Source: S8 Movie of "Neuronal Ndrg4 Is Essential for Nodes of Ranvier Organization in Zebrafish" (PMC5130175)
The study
The authors use zebrafish mutants, morpholino knockdowns and mRNA injections to ask what the gene ndrg4, and proteins of the vesicle docking and fusion machinery such as Snap25, do in the organisation of myelinated axons of the peripheral nervous system.

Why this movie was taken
It is a behavioural test of snap25 knockdown. Embryos were injected with 0.6 pmole of a 5'UTR morpholino against snap25a and snap25b, and tested at 3 days post fertilization. Larval movements in the touch-response test were recorded at room temperature with a Zeiss Lumar.V12 stereoscope and an AxioCam MRc camera. The image is greyscale, a single panel, with no fluorescent marker named. One larva is visible in the first frame and one in the last; it is not stated whether they are the same animal or whether the recording is continuous. Many frames are repeats. Frame interval and scale are not given.

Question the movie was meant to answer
How do larvae injected with the snap25 morpholino behave, spontaneously and when touched?

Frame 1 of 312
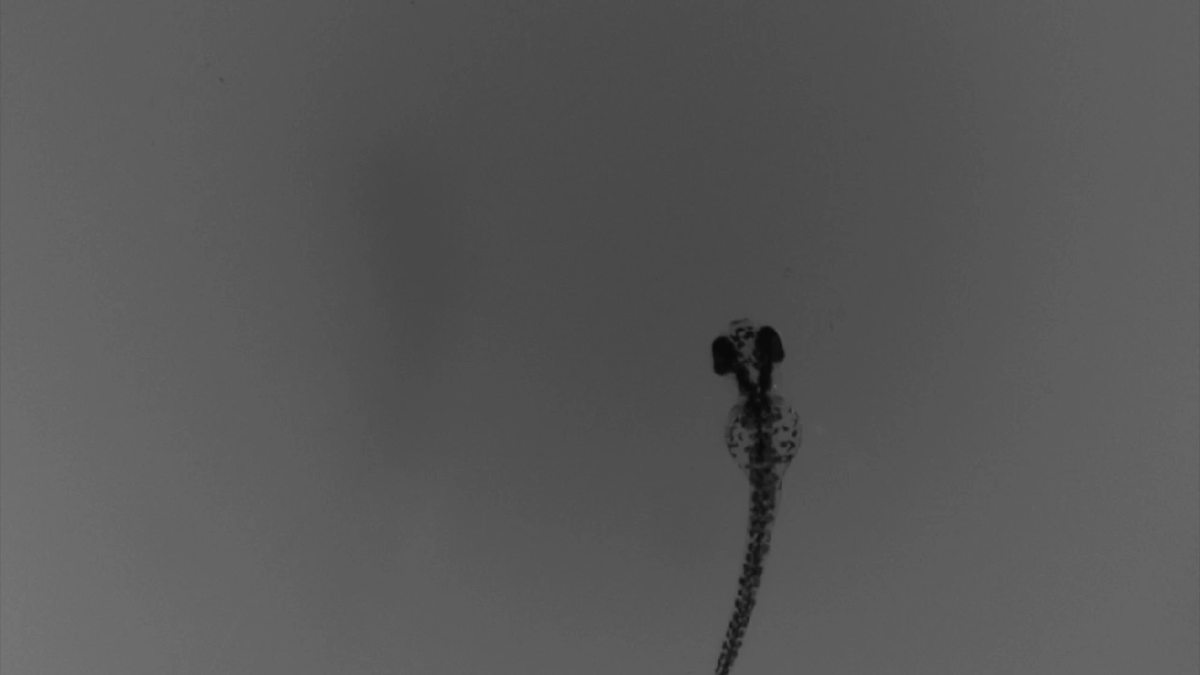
The system is the touch-escape circuit of a 3-day zebrafish larva, read out through its body movement. In wild-type larvae, trigeminal neurons sense touch on the head and Rohon-Beard neurons sense it along the trunk and tail. They excite hindbrain reticulospinal cells, including the Mauthner cells, and spinal interneurons. Motor neurons then release acetylcholine onto the segmented trunk muscle, giving a fast C-shaped bend followed by alternating tail beats.

Apart from electrical synapses, each relay needs vesicle fusion. Snap25 sits on the presynaptic membrane and zippers with syntaxin and synaptobrevin, so that calcium entry can trigger release. The morpholino blocks translation of snap25a and snap25b, probably incompletely, so the test asks how much sensory-to-motor transmission survives. A weak response alone could not say which synapse failed, nor exclude muscle defects or general toxicity.

The larva has built a recognisable body: melanin darkens paired eyes and the melanophores over head, yolk and trunk, so gross development has proceeded. It lies dorsal side up with its trunk in one shallow curve, the tail running out of view. Its sharp outline fits an animal at rest, but one frame cannot separate rest from slow movement or a fixed curvature, and no touch is visible yet.

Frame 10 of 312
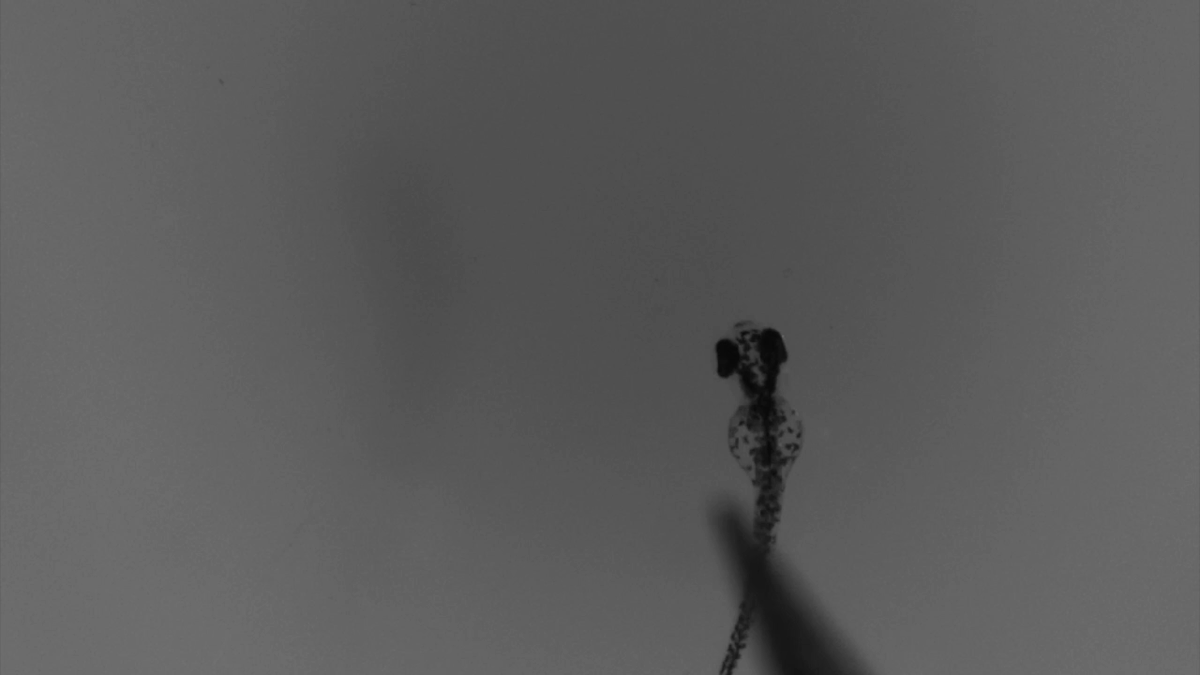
The larva's touch-escape circuit is now probably being stimulated, or is about to be, but no escape has appeared. A probe lies across the trunk behind the yolk, over skin supplied by Rohon-Beard endings. It is out of focus, so it may still be above the animal, and contact is not proven.

The body keeps its shallow trunk curve, with no C-bend or tail beat. The head and yolk have shifted and tilted only slightly, which water pushed by the probe, or a light contact, could do without any muscle contraction.

If the skin has been touched, Rohon-Beard neurons could still fire, because their endings transduce touch without vesicle release. Failure would then come at their central synapses or further downstream, including the neuromuscular junction, where release needs Snap25. It is too early to call this failure: a wild-type escape begins within milliseconds, but the frame interval is unknown and a brief bend could fall between frames.

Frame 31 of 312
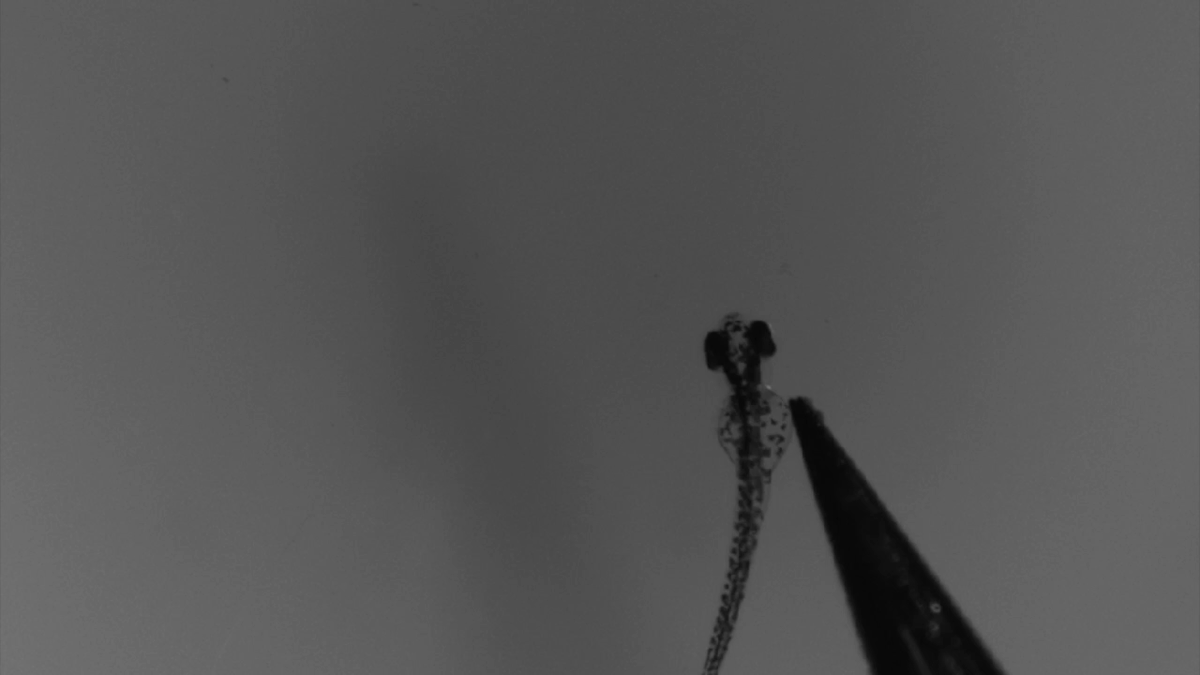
The larva is now very probably being touched, yet its trunk muscle shows no escape contraction. The probe tip is sharp in the same focal plane as the animal and meets the flank at the front of the yolk, where skin is supplied by trigeminal or Rohon-Beard endings. At frame 10 the blurred probe was more likely above the larva, so stimulation had probably not begun then.

The larva has moved slightly away from the probe and rolled about its long axis, exposing more of the yolk flank on the touched side. Its trunk keeps a smooth, shallow curve, and it has not swum away. One-sided contraction of the trunk muscle segments would bend the body, so this small roll and shift are more simply explained as passive pushing.

This fits weakened transmission somewhere between sensory neuron and muscle, as expected if too little Snap25 remains for vesicle fusion. A subthreshold touch, or a brief bend between frames, remains possible.

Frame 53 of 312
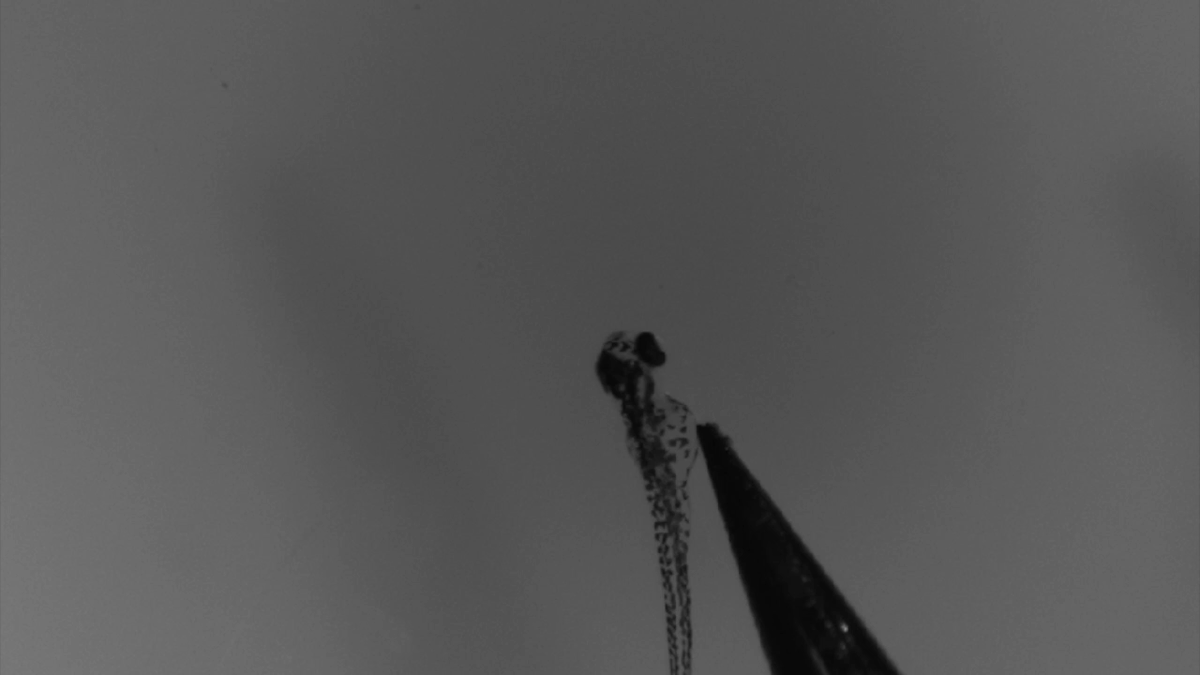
The larva is being pushed bodily by the probe, and its trunk muscle still mounts no visible escape. Its front end has moved sideways about as far as the probe tip, which stays against the same yolk flank. The tail lags behind, so the body has swung round while its shallow curve points the same way. External force moving a compliant body explains this more simply than contraction, which should carry the larva off the probe.

The larva has also rolled further: the far eye now merges with the head, and more of the touched flank faces up. It has not righted itself, but larvae of this age often lie on their sides.

This firm push makes the subthreshold touch I allowed earlier less likely. A block at central synapses or the neuromuscular junction is plausible: botulinum toxin A, which cleaves Snap25, causes flaccid paralysis. Still, muscle weakness, toxicity or a bend missed between frames cannot be excluded.

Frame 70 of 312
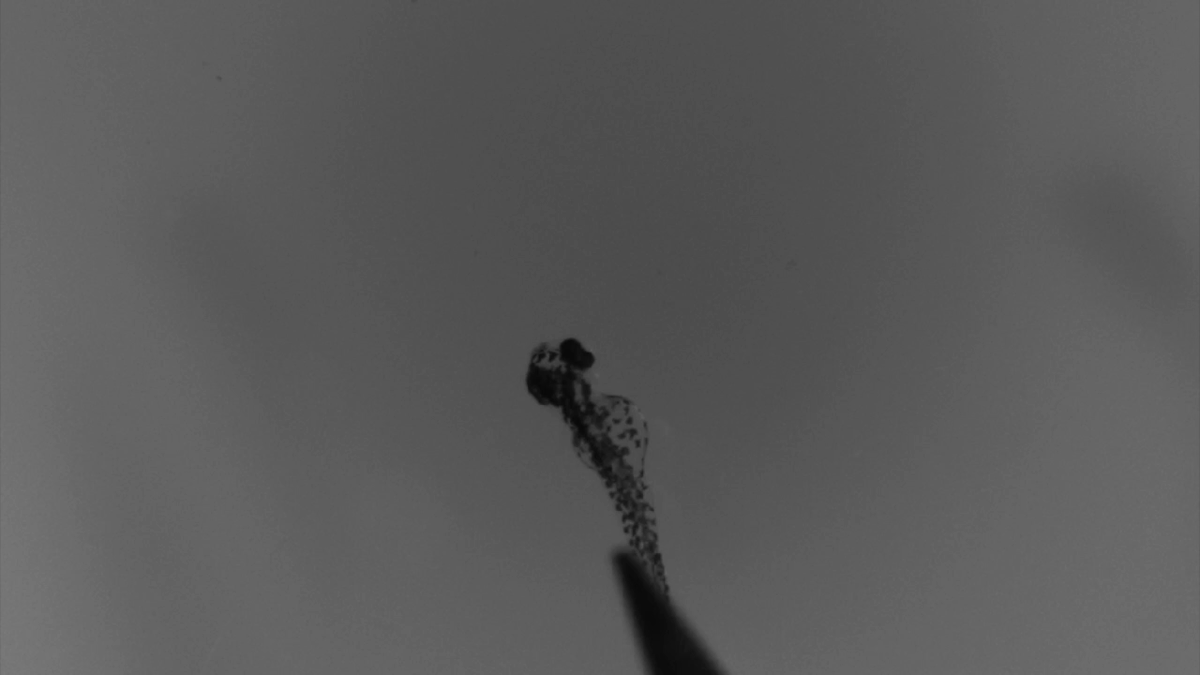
The larva still shows no escape: its body has swung to a new position without a C-bend or tail beat being visible. Nothing can be said about how long it lay still under the probe, because frames 53 to 69 hold one repeated image.

By frame 70 the head and yolk have moved a further fifth or so of a body length away from where the probe pressed, while the trunk behind has moved much less, so the body has turned about its rear. Front and trunk have turned by a similar angle, roughly 10 to 14 degrees, leaving the shallow curve almost unchanged. A contraction on one side should sharpen or reverse that curve, so a last push from the probe is the simpler cause, although a brief, weak contraction between images could also turn the head. The blurred probe now crosses the trunk behind the yolk, probably above it, so a second touch is not proven.

If it does touch there, Rohon-Beard neurons would carry the signal. Continued failure at a second site would favour a shared block, in spinal circuits or at neuromuscular junctions, over a local sensory fault.

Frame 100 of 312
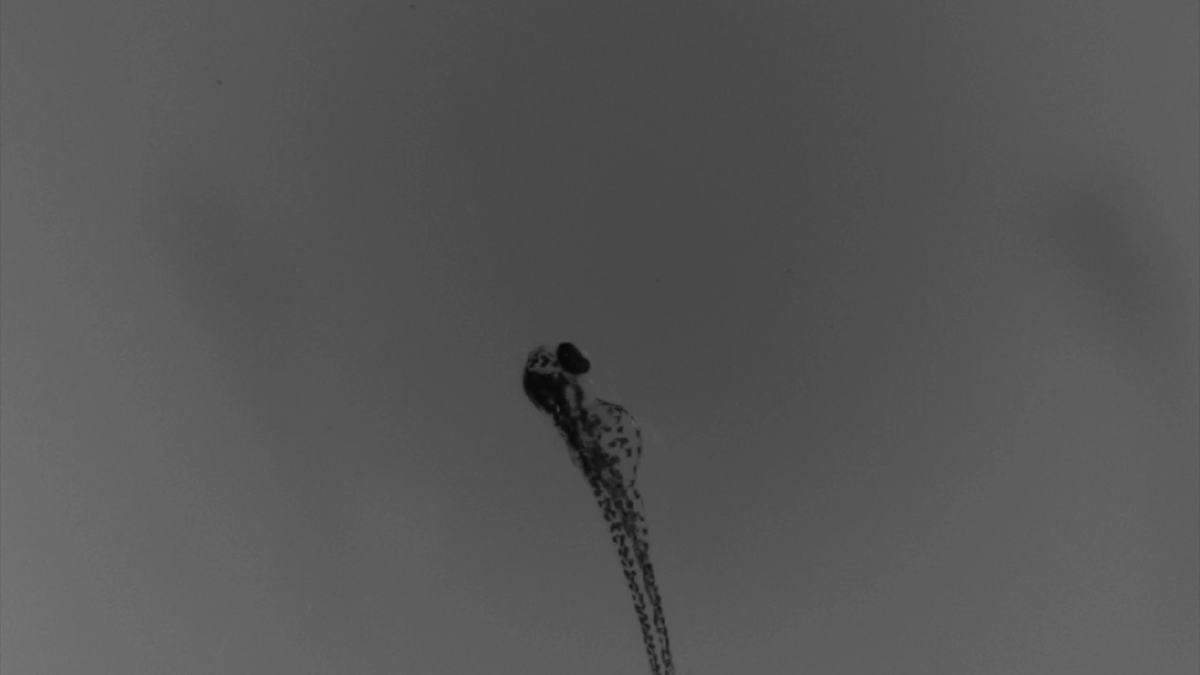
The larva is left alone again, and its motor system produces no visible swimming, either as the probe goes or afterwards. By frame 87 the probe has left and the body has rolled only slightly further onto its side, with less of the far yolk flank in view. The larva is still tilted rather than in profile: one eye is distinct, and the dark pigment on top of the head still faces up. The separate dorsal and ventral melanophore stripes along the trunk were already in view at frame 53, so most of the roll came during the push.

Head and yolk barely shift, and the trunk shows no C-bend. So small a roll is simply explained by the probe releasing a limp body, although a weak twitch between images cannot be excluded. The second touch I considered remains unproven, so it cannot help locate the block.

At frame 100, the next new image, the larva lies almost exactly where it was, without righting or swimming spontaneously. This fits weak motor output after Snap25 loss, but it rests on two images, and larvae of this age often rest tilted: some in the study's wild-type recording also lie on their sides before being touched.

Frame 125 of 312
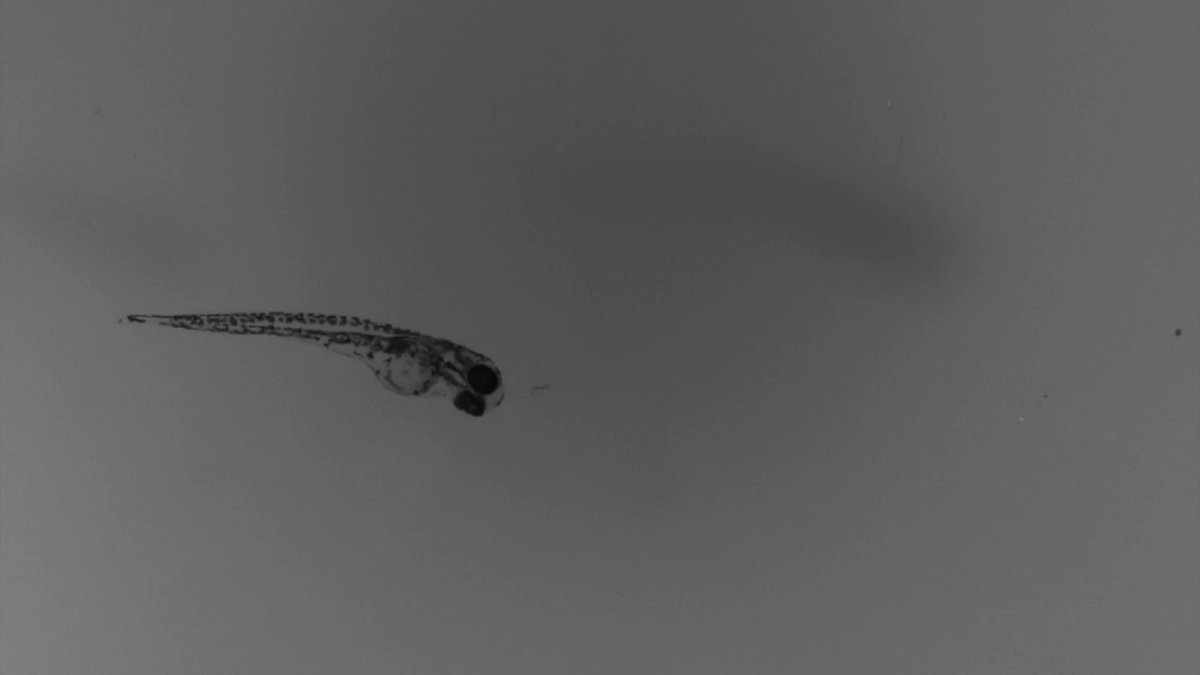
The larva shows no spontaneous swimming up to frame 124: head, yolk and trunk hold the same posture, with only a drift of about two percent of body length. This extends the inactivity seen without the probe, although the whole pause rests on three distinct images, so its duration is unknown.

The sudden change at frame 125 is probably a cut to a new recording, not an escape. Body position, background shading and debris all change together, which swimming would not do, and it may be a different larva.

This animal lies on its side, tilted enough to show both eyes, with a nearly straight trunk and tail. The complete body axis and orderly melanophore stripes suggest that axial development has largely proceeded, making gross malformation a weaker explanation for poor movement. They do not test muscle function or vesicle release, and no probe touches it yet.

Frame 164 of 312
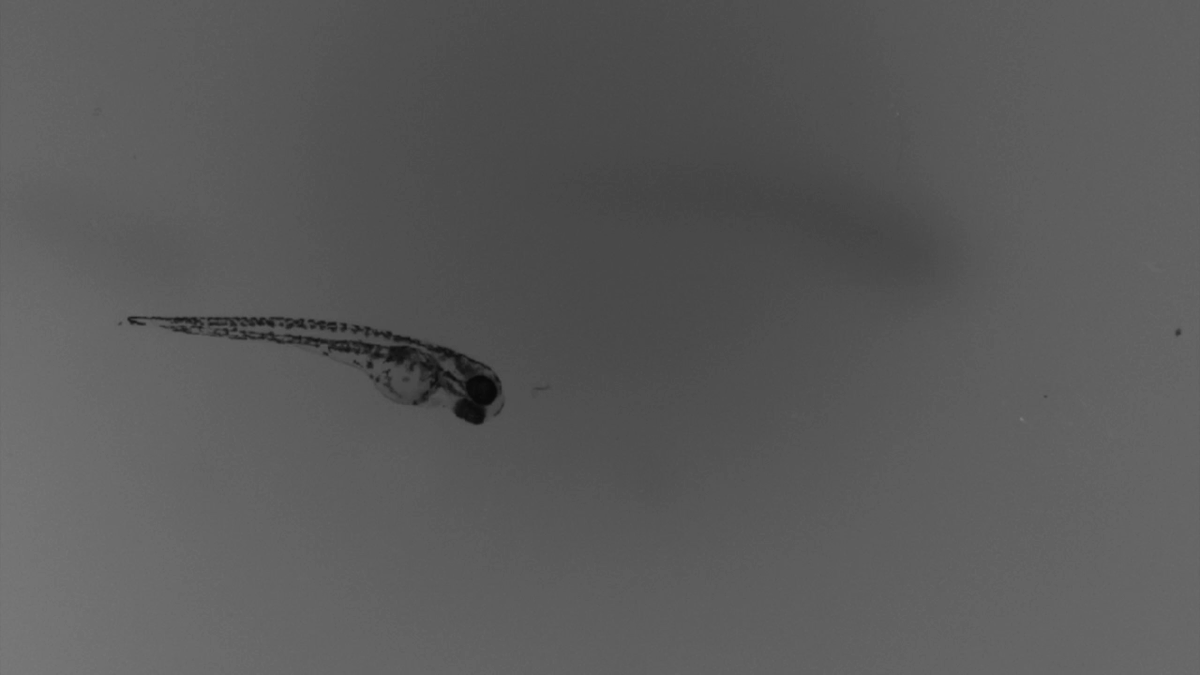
The larva's trunk muscle probably contracts spontaneously here, in a weak movement that does not become swimming. At frame 130, with no probe visible, the bend behind the head opens out so that the trunk straightens, the rear half of the body swings dorsally, and the tail end hooks ventrally. The body also rolls closer to profile and the head draws back by about two percent of body length. By frame 147 it has returned almost exactly to its earlier posture, and by frame 164 the head has only dipped slightly while the tail stays put.

A change of curvature that reverses fits a brief contraction followed by elastic recoil. A speck of debris just ahead of the snout does not move, which argues against disturbed water, though local flow is not excluded. If the movement was active, motor neurons probably still release some acetylcholine, consistent with partial Snap25 knockdown, and the muscle can shorten. This argues against complete paralysis in this larva, though not necessarily in the earlier one. Propulsion needs repeated, alternating bends. None are visible, but a single image captures the movement and others may be missed between images. Touch transmission remains untested here.

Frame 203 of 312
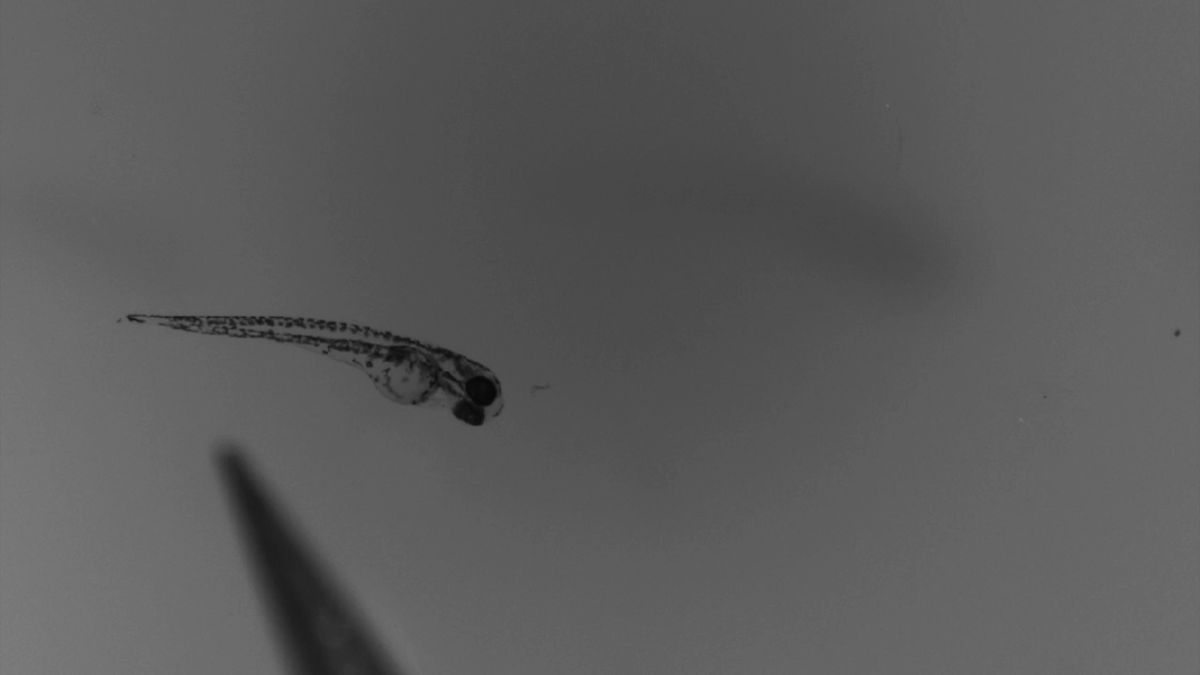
The larva stays at rest, and its motor system does not repeat the brief bend seen at frame 131. Head, yolk, trunk and tail tip hold essentially the same posture through frame 197, so any spontaneous output is sparse, though repeated frames leave the length of this pause unknown.

By frame 203 the probe has entered on the ventral side of the tail, but its tip is blurred and clear of the skin. The Rohon-Beard endings there have therefore not visibly been touched, and the lack of an escape says nothing yet about Snap25-dependent transmission. Moving water can excite lateral-line hair cells, but the flow here may be too weak, and a 3-day larva need not respond to it.

The probe's arrival barely shifts the body. This modestly favours muscle contraction over disturbed water for the bend at frame 131, although the flows may have differed. The still posture gives a clean baseline if touch follows.

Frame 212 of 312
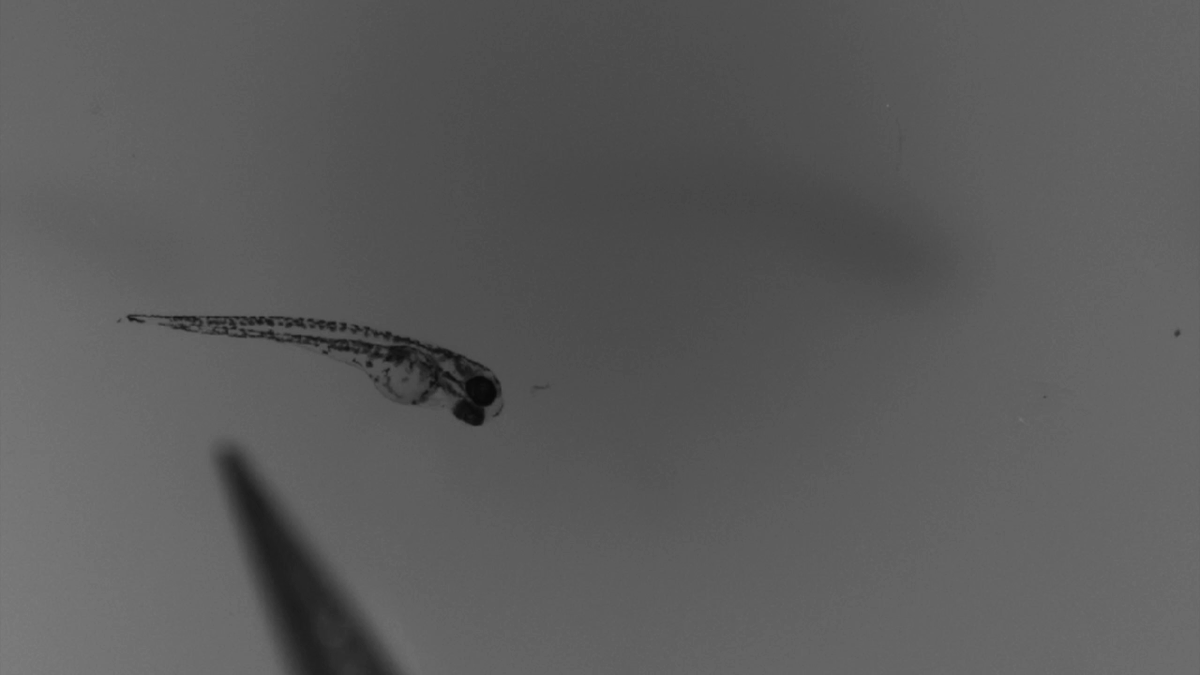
The larva's motor system cannot be judged over this interval, because frames 203 to 212 hold a single repeated image. Head, yolk, trunk, tail tip and probe are all identical, so the lack of a bend or twitch adds no evidence of reduced spontaneous movement.

The probe's blurred tip is still clear of the ventral tail skin. Rohon-Beard endings there have not visibly been touched, and Snap25-dependent touch transmission remains untested in this recording.

